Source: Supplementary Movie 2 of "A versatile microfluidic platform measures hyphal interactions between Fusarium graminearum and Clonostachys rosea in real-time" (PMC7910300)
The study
The authors built a microfluidic device in which two fungi grow towards each other from opposite inlets through 10 µm deep channels made of diamond-shaped segments (490 × 430 µm) joined by 20 µm wide openings, so that single hyphae can be followed live. They pair the plant pathogen F. graminearum with C. rosea, a fungus studied as a biological control agent.

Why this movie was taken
It follows one interaction channel at high time resolution. F. graminearum strain 8/1-wt-GFP expresses GFP constitutively (green; hyphae about 6 µm wide) and enters from the left; C. rosea strain 016 carries no fluorophore (hyphae about 3 µm wide) and enters from the right. Top panel: phase contrast, showing all hyphae. Bottom panel: GFP fluorescence of the same field. The PDMS and glass device is filled with potato dextrose broth and kept at 25 °C; 10× objective. One image every 10 min for 19 h 30 min, starting before the hyphae meet; time stamp hh:mm. Scale bar 200 µm.

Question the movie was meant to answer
How do the hyphae of each fungus grow, and what happens to the GFP signal over time, when the two share a channel?

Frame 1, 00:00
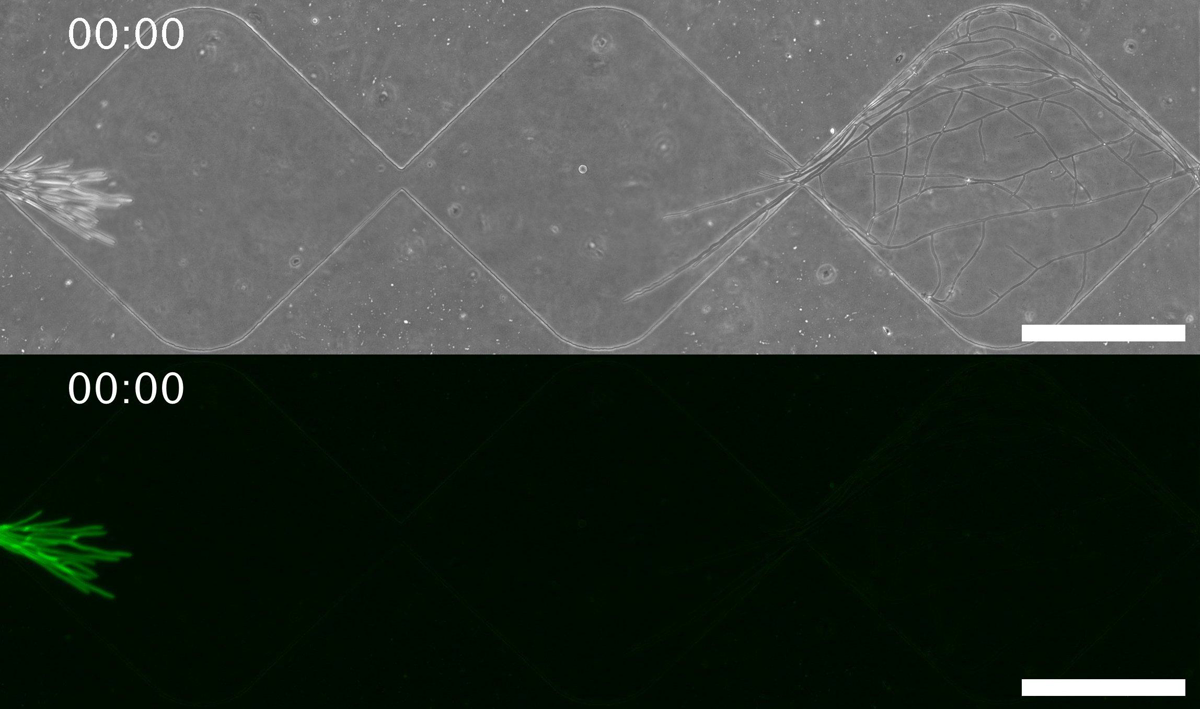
Two filamentous fungi are still growing as separate colonies, their fronts about 600 µm apart with an empty stretch of channel between them. A hypha is a walled tube that extends only at its tip. Turgor and cytoplasmic flow push the tube's contents forward, while vesicles deliver membrane and wall-building enzymes to the apex; side branches behind it fill in the colony and absorb nutrients from the broth.

Fusarium graminearum has just come through its narrow inlet and spreads as a dense fan of thick, roughly parallel hyphae, about 150 µm into the first segment. GFP fills these hyphae up to their tips, as expected for constitutive expression in intact, cytoplasm-filled cells. Later loss of signal could mean leakage, lysis, falling synthesis or quenching of GFP, so hyphal form in phase contrast will matter.

Clonostachys rosea is further along. Its thin, unlabelled hyphae have colonised the far segment, with leading hyphae bundled along the wall and many side branches crossing the interior, some perhaps fused into a network. Two groups of leading hyphae have already passed the opening into the middle segment.

The experiment asks whether either fungus changes its growth as they approach and touch, and whether Fusarium keeps its GFP. No contact is visible yet, so this frame is the baseline.

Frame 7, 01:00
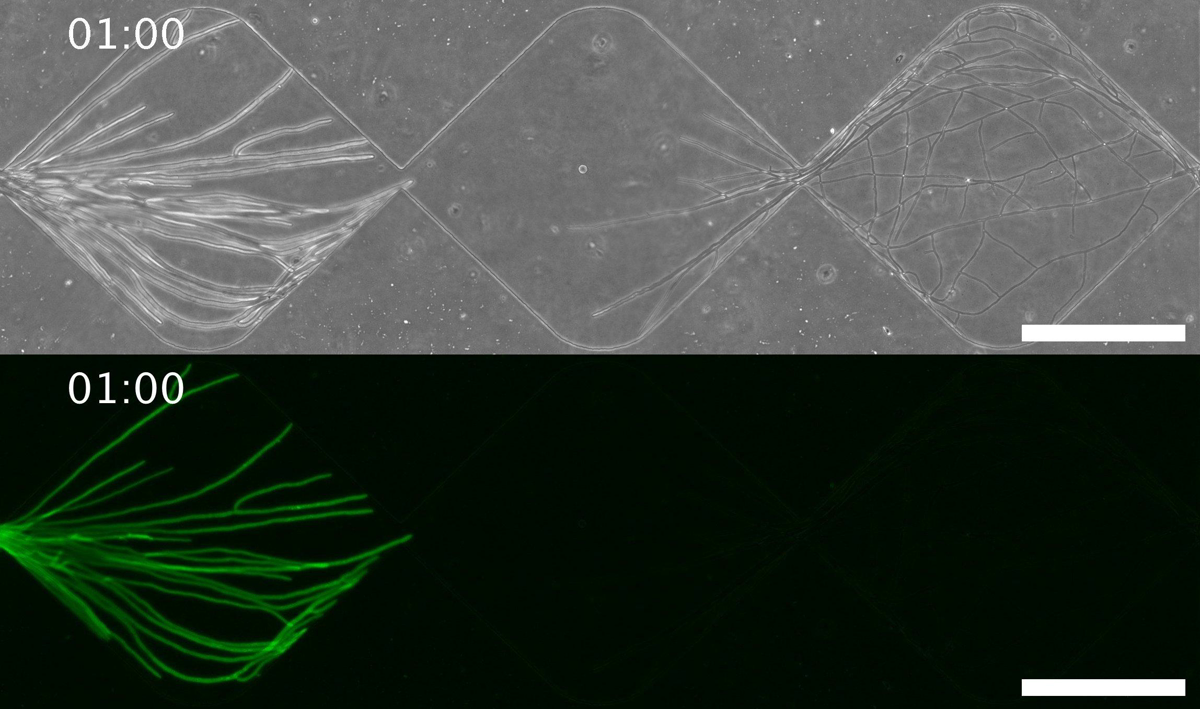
Fusarium is exploring fast: its leading tips advance steadily at about 6 µm/min, covering some 340 µm in the hour, and one has reached the opening into the middle segment. Such extension needs a large vesicle supply from far behind the apex. The leading hyphae spread apart in the open space, perhaps by negative autotropism, where tips avoid sibling hyphae or their local nutrient depletion. Those that hit the side wall bend and follow it towards the opening, as expected when a growing tip is mechanically deflected. Side branches also turn forward beside their parent. GFP still fills the hyphae to their tips, so they appear intact.

Clonostachys extends more slowly. Its foremost hypha gained about 115 µm and another only about 45 µm, while new thin hyphae fan out from the opening. The fronts are now roughly 190 µm apart, and Fusarium shows no slowing that would suggest inhibition at a distance.

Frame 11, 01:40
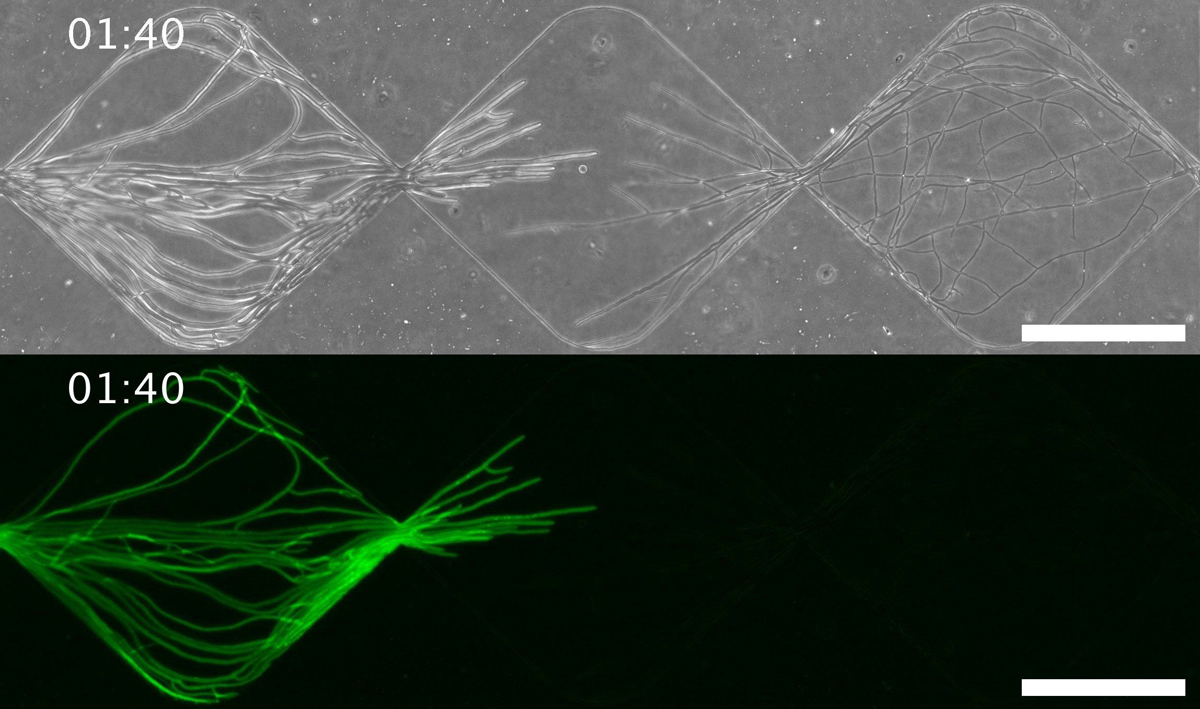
Fusarium has pushed through the opening and is colonising the middle segment without losing speed. Its foremost tip gained about 225 µm in 40 minutes, still near 6 µm/min, so the narrow passage has not limited apical supply. About eight siblings follow, splaying apart and beginning to branch. The stronger GFP signal at the opening mostly reflects crowded, overlapping hyphae rather than increased expression.

Behind the front, one Fusarium hypha met the side wall, bowed as its tip stalled, then slid back along the wall away from the opening. This looks like buckling, with turgor-driven extension continuing against an obstacle. A side branch from the bowed hypha resumed growth toward the opening, showing how branching can restore exploration.

Clonostachys's leading hypha advanced about 75 µm (under 2 µm/min). The species' fronts now overlap lengthwise, but their nearest visible hyphae remain tens of micrometres apart sideways. GFP reaches Fusarium's tips, and no inhibition at a distance or clear attraction is apparent.

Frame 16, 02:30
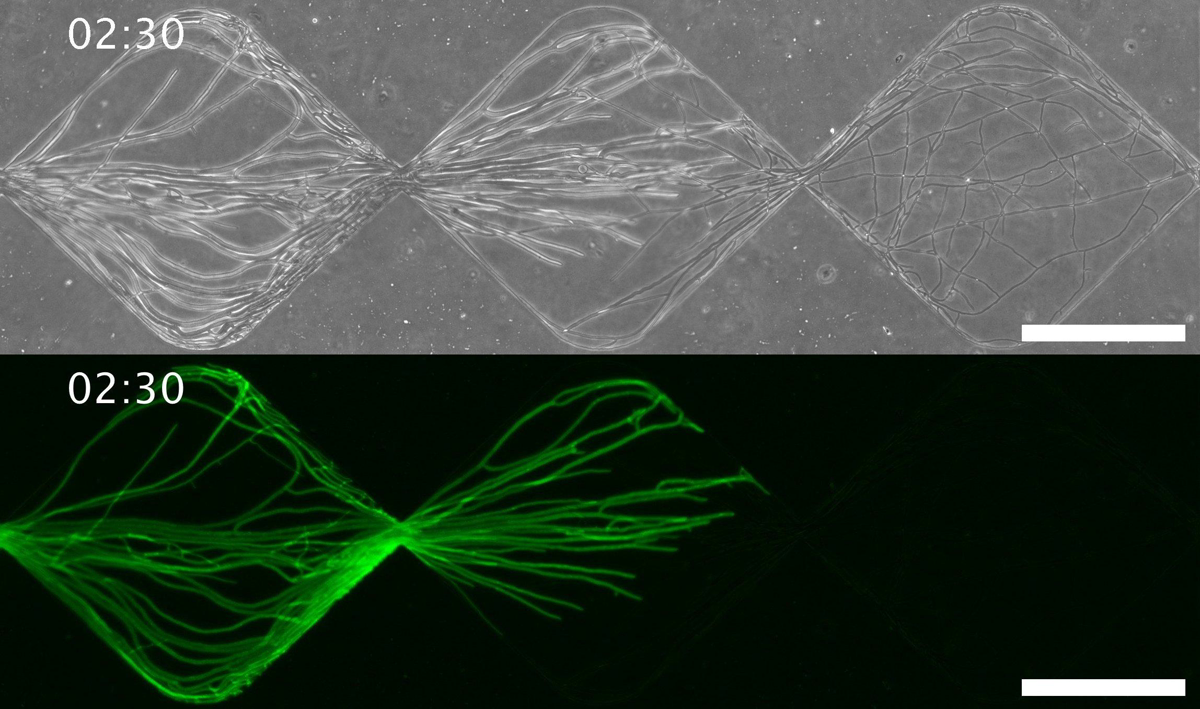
The two colonies now share the middle segment. Fusarium hyphae grow in among Clonostachys's leading hyphae and cross them in projection. A channel only 10 µm deep barely fits a 6 µm and a 3 µm hypha stacked together, so many crossings are probably real or near contact, though touching is not resolved.

Neither fungus retreats. Fusarium's foremost tip still makes about 5 µm/min until it strikes the far wall near 02:20; growth then continues along the wall toward the next opening, apparently helped by a new branch. Tips in the side fan turn at the wall the same way, so deflection explains these bends without invoking Clonostachys. One neighbouring tip nearly stops in the last 10 minutes, short of the wall and among Clonostachys hyphae; whether this is obstruction, a local effect or a brief pause is unclear.

Clonostachys's leading hypha keeps to about 2 µm/min and reaches the opposite wall by about 02:10. GFP fills Fusarium's tips beside it, so first encounters cause no visible leakage or lysis.

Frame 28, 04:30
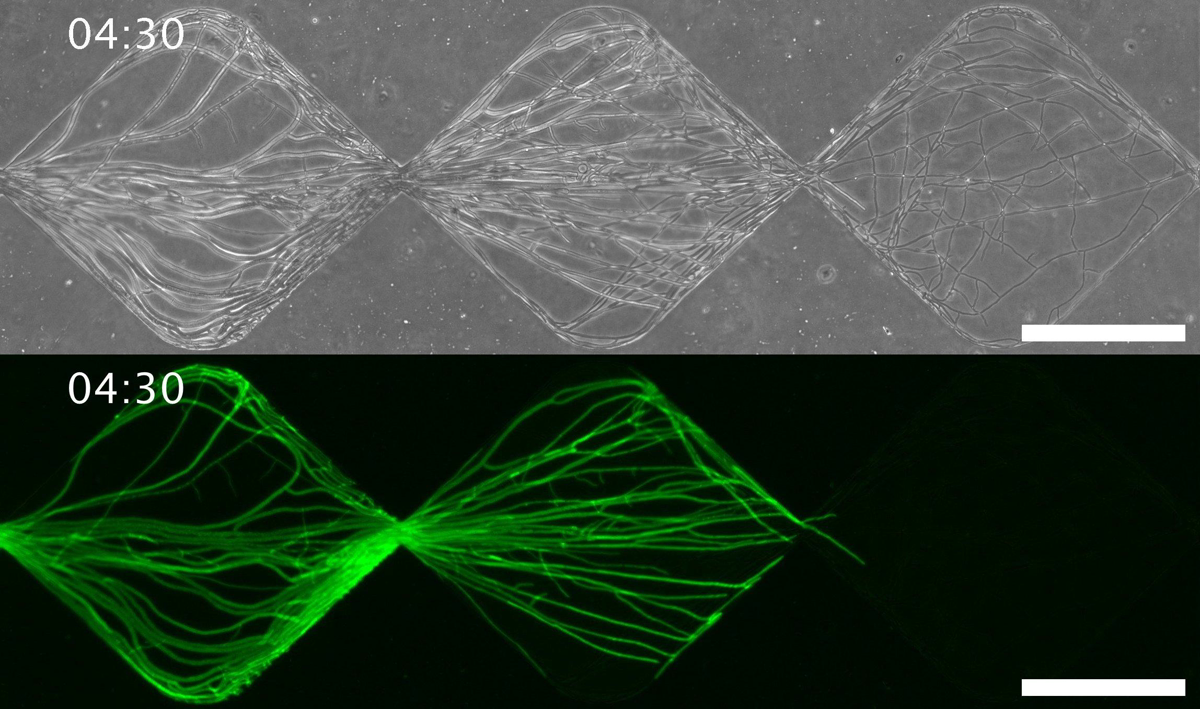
Fusarium's invasion has changed from rapid advance to near standstill. Its foremost tip crossed the middle segment by about 02:50, waited some 30 minutes at the far opening, then entered Clonostachys's segment at up to about 4 µm/min, slower than its earlier 6. It grew about 90 µm and stopped by 03:50, roughly 10 µm short of a Clonostachys hypha. By 04:00 the tip had drawn back about 6 µm and stayed there, as might happen if turgor fell. A second, short branch beside it also stalled, and tips along the opposite wall arrested too.

Walls and crowded hyphae could block individual tips, but arrest of most of the front within about half an hour suggests a shared cause as well, perhaps Clonostachys metabolites, nutrient depletion or altered pH. This movie cannot separate them. The foremost tip stopped before visibly touching the hypha ahead of it, so contact at its apex was not needed.

Fusarium is alive enough to branch: short laterals emerge well behind the front, as often happens when apical growth is checked. GFP still fills the stalled tips. A very weak glow, however, starts to fill the channel lumen from about 03:40, first near the far opening, while the device outside stays dark. Early GFP leakage or a secreted fluorescent product could cause it. Clonostachys adds short branches to its network.

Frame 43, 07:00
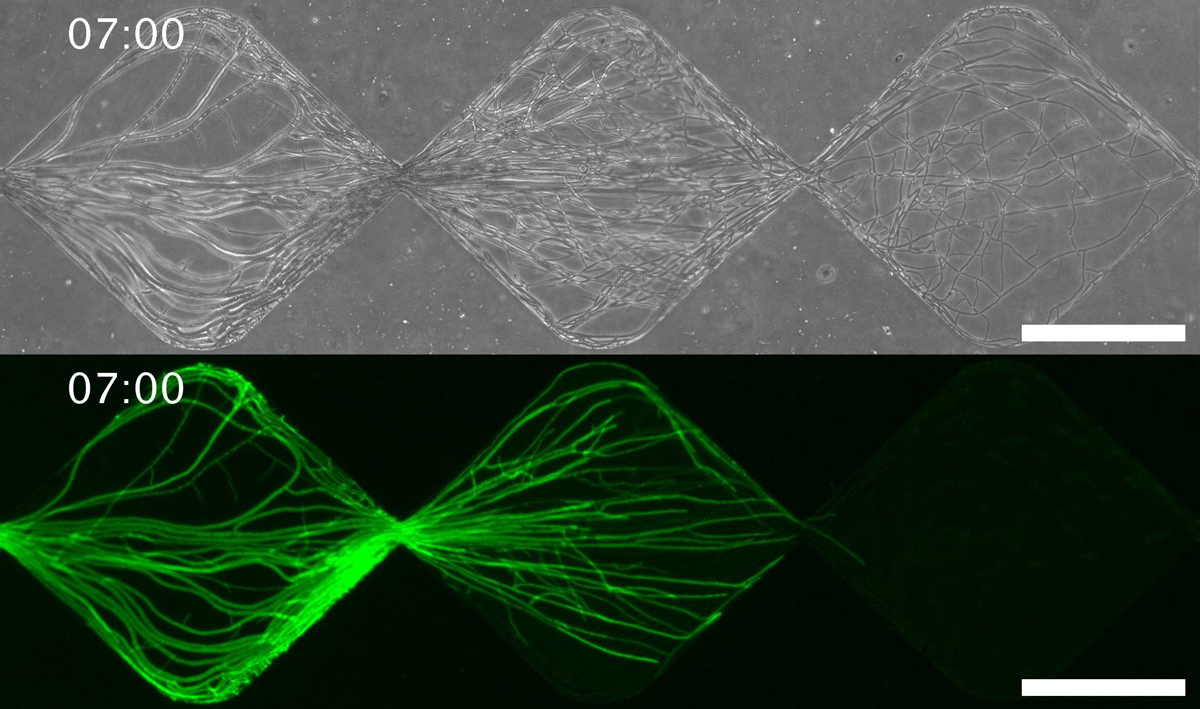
Fusarium's stalled pioneers are losing GFP while Clonostachys grows across and past them. In the far segment a thin Clonostachys branch reaches and crosses the longest pioneer at about 05:00, and another reaches it from the opposite side by about 05:40. The pioneer's GFP begins to fall at about the first crossing, halves by about 06:20 and is down to a third by 07:00. It loses its bright phase contrast too, though its tube outline stays, so cell contents are probably being lost. Growth had stopped an hour before the first crossing, and phase contrast was already weakening, so contact did not start the decline. Fading is not confined to that segment: a hypha along one side wall of the middle segment fades almost completely by about 05:30. The first segment stays bright, so uniform photobleaching is unlikely.

The colony behind is still active. Fusarium branches fill in near the first opening, one skirting the outer wall at roughly 2 µm/min between 05:40 and 06:40, so the middle segment is not wholly non-permissive.

Clonostachys branches densely around the far opening. Thin hyphae without GFP, probably Clonostachys, have also come through the first opening and lie about 160 µm inside the first segment by 07:00, advancing near 2 µm/min behind Fusarium's front. Weak, patchy fluorescence appears along hyphae in Clonostachys's own segment from about 05:20; GFP uptake and autofluorescence are both possible. Nothing shows penetration of Fusarium.

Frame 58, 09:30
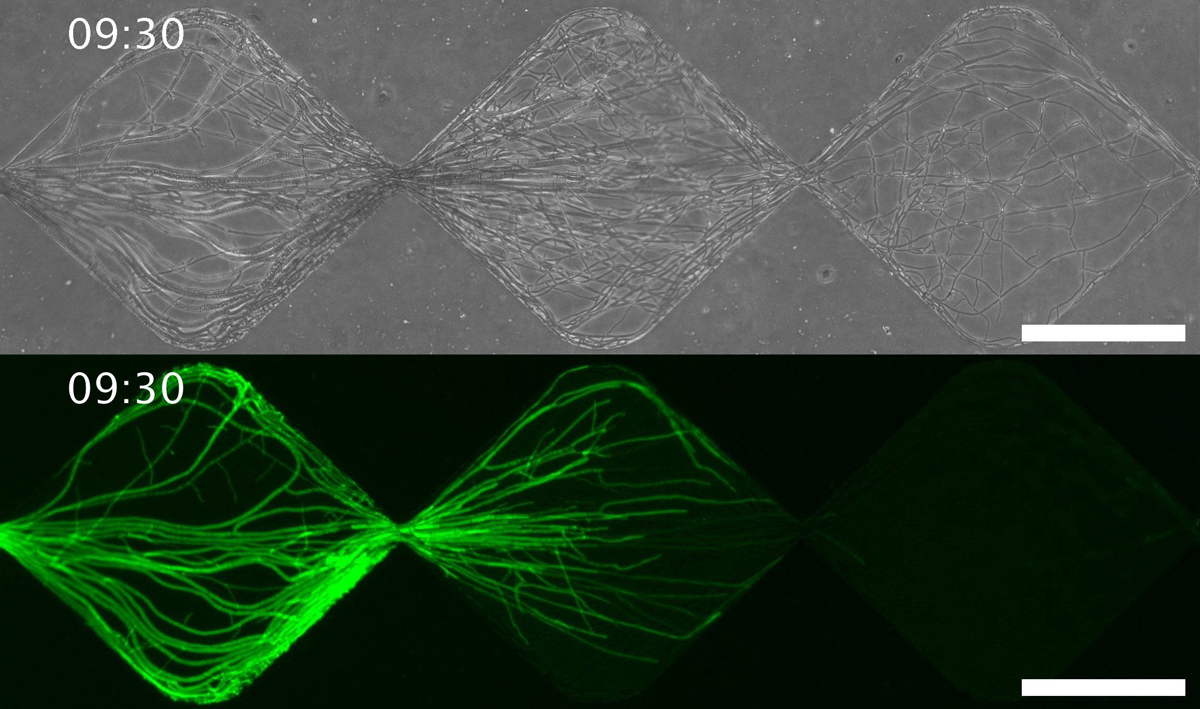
Fusarium is losing GFP mainly from its invading front backward. The pioneers beyond the far opening are now barely detectable, and the central hyphae have lost most of their signal over roughly the last 150–250 µm before that opening, while staying bright near the first opening. Fading is uneven: neighbours differ, several bright stretches end abruptly, and the hypha that had skirted the outer wall breaks into lit and dark stretches from about 08:30. This suggests damage confined by septa, perhaps with plugged pores, as Woronin bodies do in wounded hyphae of other ascomycetes (PMC5745230).

Tube outlines persist where GFP has gone, so the walls have not visibly dissolved. GFP is usually long-lived, so such fading probably reflects leakage, proteolysis or acidification more than reduced synthesis alone; death is likely but unproven. The lumen glow keeps rising in the middle and far segments, which fits leakage but does not identify the fluorescent molecule.

Clonostachys, judged by its thin, GFP-free hyphae, fans out from the first opening and runs between the main Fusarium hyphae, which keep strong GFP. Weakly GFP-positive laterals there are Fusarium's own. In Clonostachys's segment the patchy signal along its hyphae brightens to a peak near 08:00 and then weakens, so it is not a steady build-up.

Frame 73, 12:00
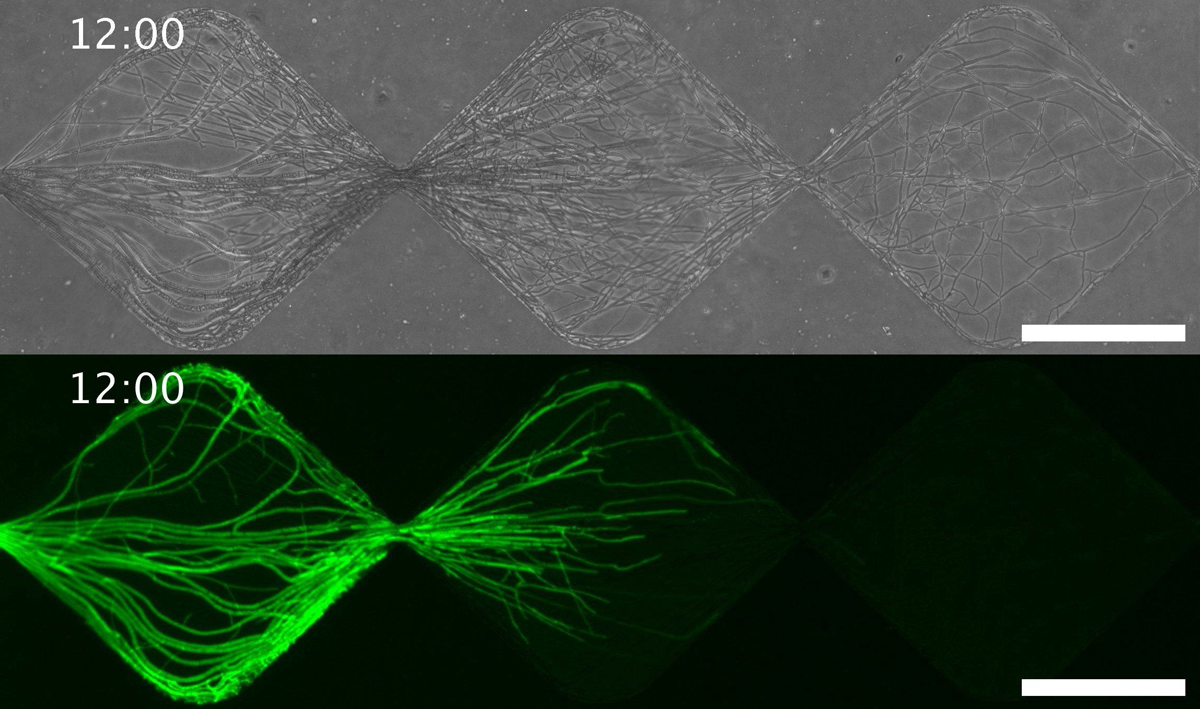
Fusarium's loss of GFP continues through the middle segment, hypha by hypha and now partly out of order. A long hypha along one side wall, still lit at 09:30, fades until it is barely visible by 12:00, and several neighbours end closer to the first opening. Along the opposite wall a bright stretch survives beyond a much dimmer one, and the wall-skirting hypha is reduced to fragments. This patchiness, and the sharp ends on other hyphae, fit compartments failing separately behind sealed septa. Where empty-looking tubes can be followed in phase contrast they remain in place, so lost contents or quenched GFP fit better than wholesale wall digestion. No surviving Fusarium tip retakes the lost ground.

In the first segment Clonostachys's fan of thin, GFP-free hyphae lengthens and thickens behind Fusarium's front. The crowded Fusarium bundle nearest the first opening dims modestly, while several main hyphae look more beaded or granular, perhaps from vacuolation under stress or ageing. They still hold strong GFP, so contact or proximity does not kill at once; the lag suggests gradual damage, though enzymes, toxins and starvation remain unresolved.

The patchy fluorescence along hyphae in Clonostachys's own segment has largely faded, and the lumen glow there starts to decline after about 10:00.

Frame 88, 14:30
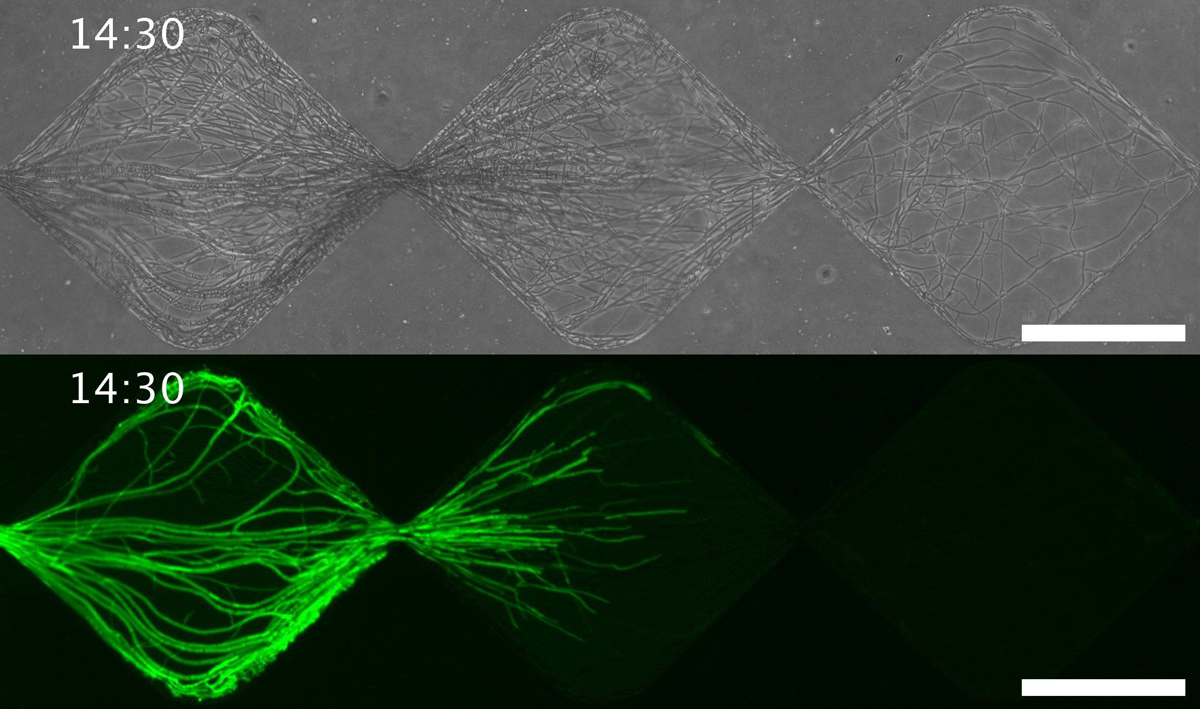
Clonostachys is filling the gaps among the Fusarium hyphae in the first segment, while GFP loss in the middle segment continues at about the reduced pace seen since 09:30. Spaces that were open at 12:00 now hold a dense mesh of fine hyphae with no matching GFP, so most are probably Clonostachys. The main Fusarium hyphae beside them keep their signal, with only modest dimming in places, which again shows that close company does not quickly empty a cell.

In the middle segment, the longest remaining Fusarium hypha fades mainly between about 12:50 and 14:00. In another, a stretch about 100 µm long keeps nearly all its GFP while the part behind it, nearer the first opening, fades to a trace: the base of a hypha can fail before its outer compartment. If the septal pores between them were open, GFP should even out, so the contrast supports sealed septa, although the septa themselves are not resolved. Many neighbours still end where they did at 12:00. Older compartments near the opening may be tougher or better supplied from behind. Surviving Fusarium compartments persist without visibly regrowing, so containment is not recovery.

